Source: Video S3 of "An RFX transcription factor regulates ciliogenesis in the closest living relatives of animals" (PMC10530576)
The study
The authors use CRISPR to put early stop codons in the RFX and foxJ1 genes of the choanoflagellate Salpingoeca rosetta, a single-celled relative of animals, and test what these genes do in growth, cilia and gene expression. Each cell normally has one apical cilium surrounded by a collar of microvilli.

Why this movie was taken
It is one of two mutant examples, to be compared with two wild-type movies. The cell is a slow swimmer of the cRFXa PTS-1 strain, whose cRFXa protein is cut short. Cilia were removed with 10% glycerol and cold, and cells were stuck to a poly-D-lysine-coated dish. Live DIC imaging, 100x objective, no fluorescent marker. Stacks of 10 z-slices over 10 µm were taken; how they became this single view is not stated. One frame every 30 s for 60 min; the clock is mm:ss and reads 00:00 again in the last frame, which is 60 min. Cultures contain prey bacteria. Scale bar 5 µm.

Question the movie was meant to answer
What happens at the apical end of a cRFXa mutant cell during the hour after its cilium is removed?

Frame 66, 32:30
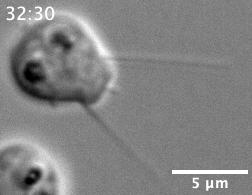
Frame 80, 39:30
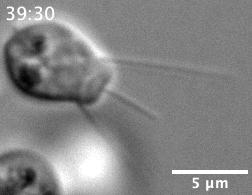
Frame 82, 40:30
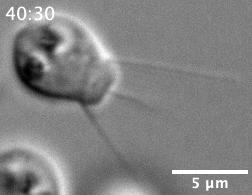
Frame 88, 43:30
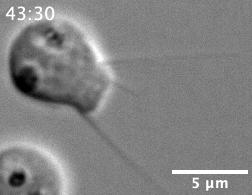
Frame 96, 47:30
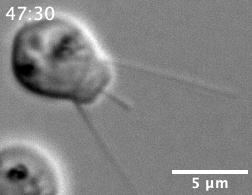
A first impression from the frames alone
The cell appears to build its cilium twice: a shaft of over 4 µm is lost and a second grows from the same site. Frames show a thin straight process at 32:30 that lengthens to over 4 µm by 41:00. It is enveloped by swollen membrane at 41:30-42:30 and no shaft is visible at 44:00. A dot-like stub then appears at 44:30 and lengthens to about 3.5 µm at 50:00 and about 6-7 µm near the end. Steady growth from a sharp short tip fits new assembly better than a shaft tilting back into focus. Inference: the truncated-cRFXa cell can initiate and extend a cilium but may not stabilise a young one. Retraction, shedding and axoneme internalisation are all possible; no shed piece was seen. S. rosetta can retract its flagellum within seconds when confined (PMC10770216), but confinement is not evident here.

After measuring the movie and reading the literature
Mutant cell's young cilium collapses, then regrows
In this one mutant cell a new cilium grows to about 4 µm, swells and sinks back into the cell within about three minutes, and another then grows from the same spot; the paper already reports and counts this as "ciliary collapse".

After its cilium is removed, a choanoflagellate grows a new one from the apical face inside the collar. The first reader saw this mutant cell do so twice, losing a shaft of over 4 µm in between. What could not be tested comes first: the z-stacks are not available and there is no marker, so where the axoneme goes is unknown, and so is the cause in this cell.

The loss and regrowth are in the pixels. A thin straight process lengthens from 0.8 to 4.0 µm between frames 66 and 81, at 0.41 µm/min. At frame 84 its near part swells while a thin tip still sticks out; it becomes a web, then a cone sinking into the apex. A faint displaced thread at frame 88 is unexplained, and at frame 89 nothing is visible. The signal 1-3 µm from the base falls from about 28 SD above background at frame 83 to zero at frame 87 and stays near zero to frame 91. A dot appears at the same place at frame 90 and grows at 0.48 µm/min to 3.6 µm by frame 102. The cell shifts by a few pixels around the loss, but sharpness is unchanged and no frame is repeated, and a tilting shaft would not swell and then regrow linearly from a dot.

It is one of 6-7 collapses at that site in the hour, the others being short stubs that balloon and vanish. The second mutant cell shows about 5-6. One of two wild-type cells probably shows one, during movement; the other shows none until beating and bacteria hide the shaft. These counts were made by eye, and four example movies cannot establish a genotype difference.

The best explanation is collapse and resorption of a nascent cilium followed by new growth. Shedding and confinement are disfavoured.

This is the source paper's own main result. Its abstract names "collapse and resorption of nascent cilia"; Figure 2D draws the loop back to new growth; Figure 2F shows the balloon; Figure 2G counts 6.24 events per mutant cell per hour against 1.00 in wild type, with this movie cited. Figure S2D-H plots only completion over time. The reader's condition, equally frequent loss in wild type, is answered by Figure 2G: wild type does it, about six times less often.

What is left is the shaft length at collapse and the similar regrowth speed, in one cell. Base-first swelling is not a rule: other events swell along the whole rod or farther out. Interest is low.

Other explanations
1. Shaft tilts out of view and back, about 3%. For: single view from z-stacks, cell shifts 5-8 px at f87-91, collar edge faint at f88-90. Against: stepwise swelling, regrowth from a dot that stays linear for 6 min, unchanged sharpness.
2. Shaft shed, about 2%. For: faint displaced thread at f88. Against: shortens within a cone joined to the cell; no detached piece in the frames.
3. Feeding protrusion, pseudopod or bacterium, about 1% for the long shaft, higher for single early blebs. Against: same site, no bacterium on the apex, same look as Figure 2F.
4. Confinement-induced retraction, under 2%. Confined cells lose the flagellum within minutes with blebs and scattered microvilli; here the collar stays, and the coverslip was floated off.

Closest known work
Nearest: PMC10530576, the source (opened). Same movie, same event, counted against wild type. Left as new: only the shaft length at collapse and the growth rates before and after, in one cell.
PMC7895527 (opened, passages): confined S. rosetta retract the flagellum within minutes and regrow it near the same place on release. Differs: confinement, established flagellum, collar lost.
PMC10770216 (opened, passages): review of that result; its "within seconds" covers the whole remodelling, the original gives minutes for the flagellum.
PMC6699714 (not opened, search abstract only): mammalian primary cilia lost mainly by whole shedding; a different mode.

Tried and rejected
Focus jump and repeated or spliced frames: rejected. Tilting shaft: disfavoured. Mutant-only behaviour: rejected. Base-first swelling as a general feature: dropped, mixed across events. Automatic length beyond f102: discarded. S1 after about f36: not used as evidence of absence. Two literature searches gave nothing closer than the source; one was off-topic.

